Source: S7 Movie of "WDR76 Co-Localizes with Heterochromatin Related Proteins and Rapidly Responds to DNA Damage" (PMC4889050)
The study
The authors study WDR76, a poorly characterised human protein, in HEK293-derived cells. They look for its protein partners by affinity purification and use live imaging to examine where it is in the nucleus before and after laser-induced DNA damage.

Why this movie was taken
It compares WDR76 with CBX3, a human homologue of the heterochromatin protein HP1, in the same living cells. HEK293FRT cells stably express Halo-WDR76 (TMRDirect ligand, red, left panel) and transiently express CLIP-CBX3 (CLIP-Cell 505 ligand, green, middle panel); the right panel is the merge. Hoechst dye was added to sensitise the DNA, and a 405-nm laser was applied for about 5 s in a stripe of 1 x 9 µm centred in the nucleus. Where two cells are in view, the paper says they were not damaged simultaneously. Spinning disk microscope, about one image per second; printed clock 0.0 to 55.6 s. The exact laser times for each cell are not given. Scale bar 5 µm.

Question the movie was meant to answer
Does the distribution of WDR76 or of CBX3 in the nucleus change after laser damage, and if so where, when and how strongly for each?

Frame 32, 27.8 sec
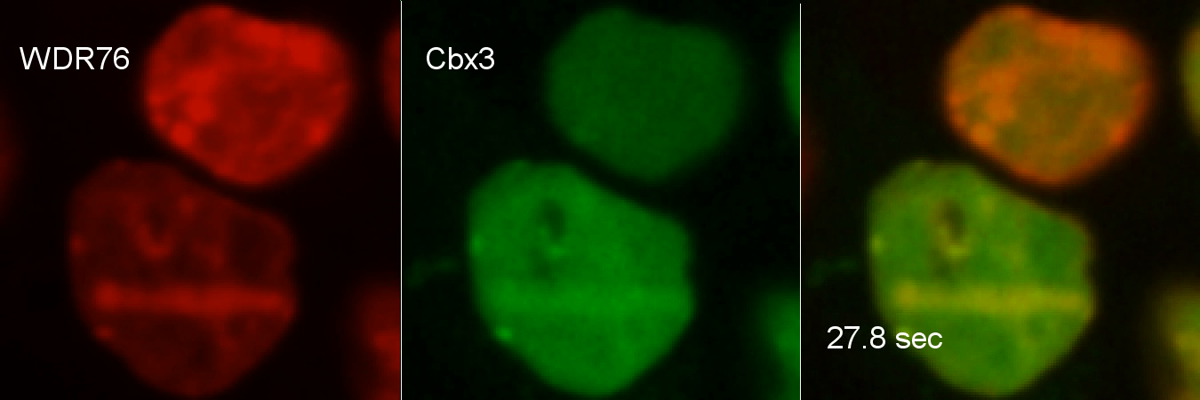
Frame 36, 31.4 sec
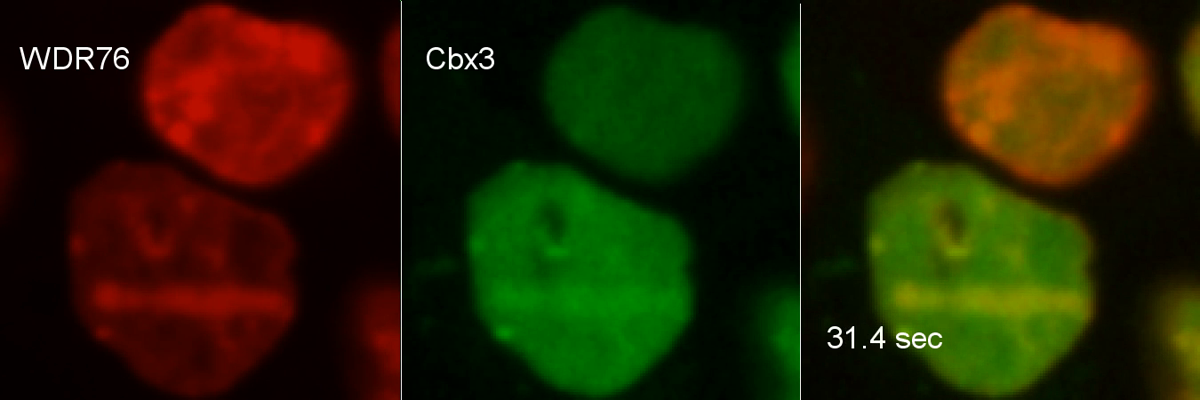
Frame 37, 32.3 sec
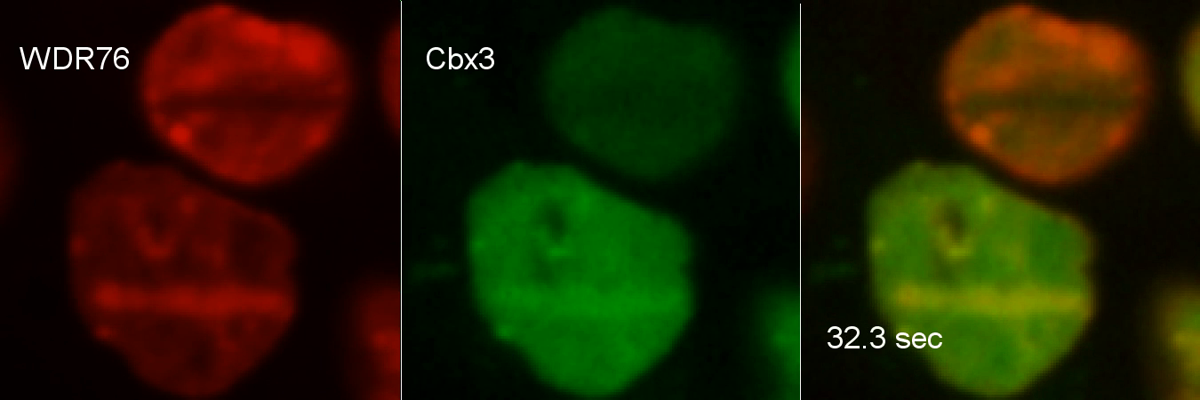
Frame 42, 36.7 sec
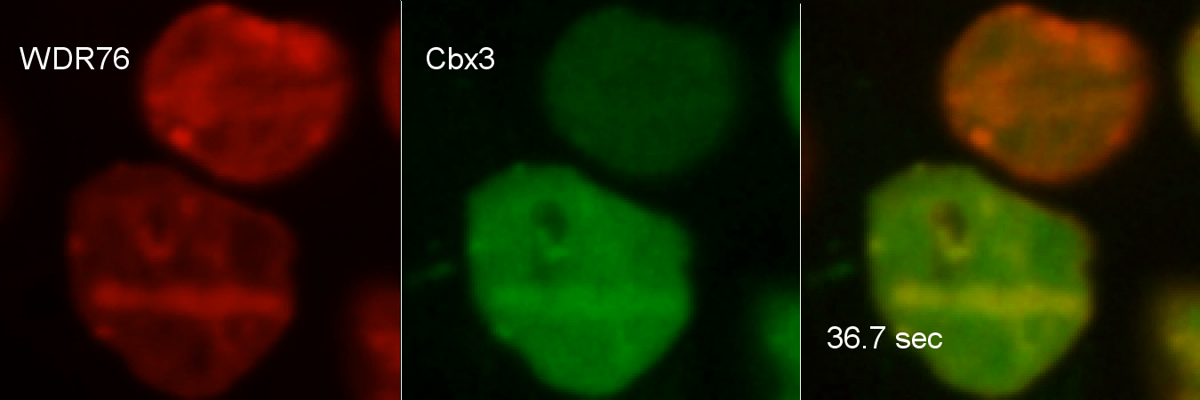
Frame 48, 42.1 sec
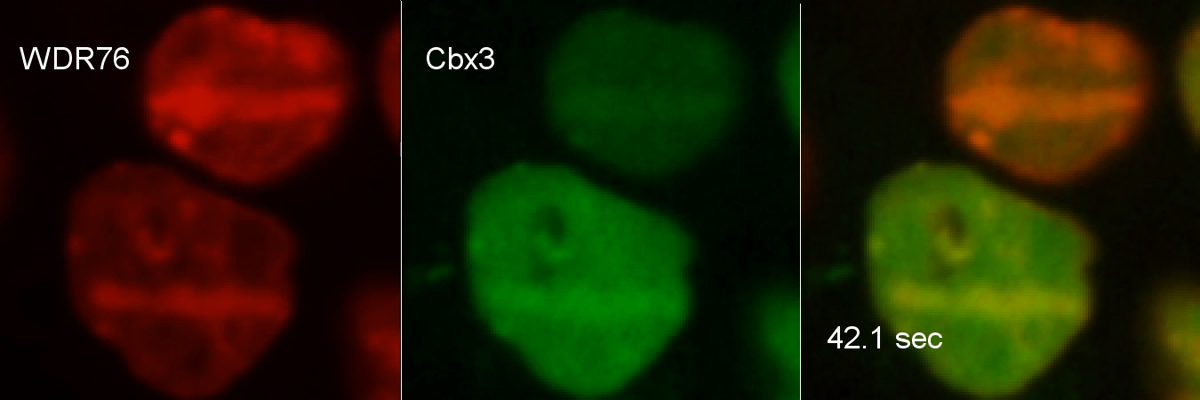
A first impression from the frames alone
WDR76 stripe weakens while the CBX3 stripe in the same place does not. Seen: the first WDR76 stripe is strongest around 20 s and is visibly softer and weaker after about 43 s, while the CBX3 line stays or becomes slightly clearer. Because CBX3 on the same path does not fall, simple loss of focus is a poor explanation. Inference: WDR76 may follow a short-lived mark, and CBX3 a slower or more lasting chromatin state. Established: ADP-ribose chains at laser damage are often removed within minutes, but nothing here shows that mark.

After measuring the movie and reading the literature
WDR76 damage stripe fades while CBX3 builds
In one laser-damaged nucleus the bright line of WDR76 loses about a quarter of its height in the half minute after its peak, while the fainter CBX3 line in the same place does not; the paper's own supplementary curves already show WDR76 fading.

After laser damage some proteins visit the site briefly and others settle in. The first reader saw the WDR76 line in the first nucleus weaken while CBX3 on the same path did not. This contrast can be tested in one nucleus only, and there it holds (1 of 1).

What could not be tested comes first. There are no z-stacks and no later images, so unbinding, spreading and a small plane change cannot be fully separated, and nothing shows what WDR76 binds.

WDR76 stripe height peaks at 68 grey levels near 21.5 s and ends at 51; CBX3 goes from 25 to 32. Red falls in 8 of 8 blocks along the line, and CBX3 rises in 7 and is flat in one. Mean nuclear red is flat, so bleaching is not the cause. Blurring the early image to the late stripe width gives only part of the drop and would halve the sharpness of undamaged detail, which was kept.

Several measurements shrink the claim. Both stripes widen, and the red excess in a wide band hardly changes, so part of the loss is spreading. The texture of the nucleus shifts in both colours as the fast fall begins, and two of the undamaged red spots also lose contrast. CBX3 rises relative to a fading nucleus; its absolute brightness is about steady.

The WDR76 fall is not universal. Of 10 nuclei followed for at least 40 s after damage, including this one, 3 lose 15% or more of the stripe height, 5 lose 2-7%, and 2 still rise; 3 of the 10 are heavily clipped. In S2, XRCC5 rises while WDR76 barely changes.

The paper's text speaks only of fast, strong recruitment, and its main figures show a WDR76 plateau with CBX3 rising. Its supplements show more: S4C has Halo-WDR76, with another dye, peaking near 20 s and then falling slowly, and S3B has CLIP-WDR76 falling while Halo-RPA1 rises. That is a tag swap, though with RPA1 and not CBX3. S4 also weakens the ADP-ribose idea, since a PARP1 inhibitor that blocked Alc1 did not change WDR76 recruitment.

I read this as early peaking and partial release or spreading of WDR76 in some cells, with CBX3 slower. The decline is already plotted by the authors, unremarked. I found no other paper on WDR76 release. Only the contrast with CBX3 in one cell is extra, and it is modest.

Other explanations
1. Stripe widening (chromatin relaxation or local spreading), about 18% as the main cause, very likely a contributor. For: both stripes widen and wide-band red excess is nearly unchanged. Widening alone at constant area would give a height near 60-61, so it could account for roughly 40% of the height loss. Against: red height x width still falls about 18%, and CBX3 height rises despite widening. S6 upper falls without widening.

2. Focus or nuclear-shape change, about 10% as the main cause. For: section shrinks, pattern correlation outside the stripe falls in both colours (0.97/0.94 to 0.94/0.91) near 36-40 s as the fast fall starts, some red spots lose contrast, neighbours drift in brightness. Against: uniform blur fails, CBX3 does not fall. A real change of plane or a colour-specific focus offset cannot be tested without z-stacks.

3. Bleaching or display scaling, about 2%: mean red flat, no clipping in this nucleus.

4. CBX3 rise partly a normalisation effect: absolute green in the band is about flat while the rest of the nucleus fades. This limits the claim to "does not fall as WDR76 does".

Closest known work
PMC4889050 (opened, source; nearest): plots the WDR76 peak and decline (S3B, S4C) and a rising CBX3 (Fig 5B). What is left is only the same-cell contrast, in one nucleus.
PMC8381207 (opened, WDR76 review): passages read repeat recruitment, not release.
PMC5358341 (opened): CBX3/HP1-gamma recruits NIPBL to breaks; same CBX3 link to damage, but fixed cells, later times, no WDR76.
PMC6284507 (not opened): a method for two-protein kinetics in one cell; the same kind of comparison.
PMC9683346 (not opened): a tool for accumulation, retention and dissipation at damage.

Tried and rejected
Rejected as causes in this nucleus: bleaching, clipping, repeated frames, lateral drift of about 2 px, uniform blur. Not rejected: a small change of plane.
My first estimates for the other nuclei used windows that did not follow each stripe block; they gave ratios of 0.77 (S6 upper) and 0.76 (S1 a). A fixed window gave 0.95 for S6 upper, which shows the value depends on method; the tracked fits in a check are the ones used.
CBX1 in S6 upper was too faint to fit. In S2 upper, XRCC5 rises while WDR76 is almost flat, so a rising partner is not tied to a WDR76 fall. Two scripts failed: an import and memory in the last part of a check.

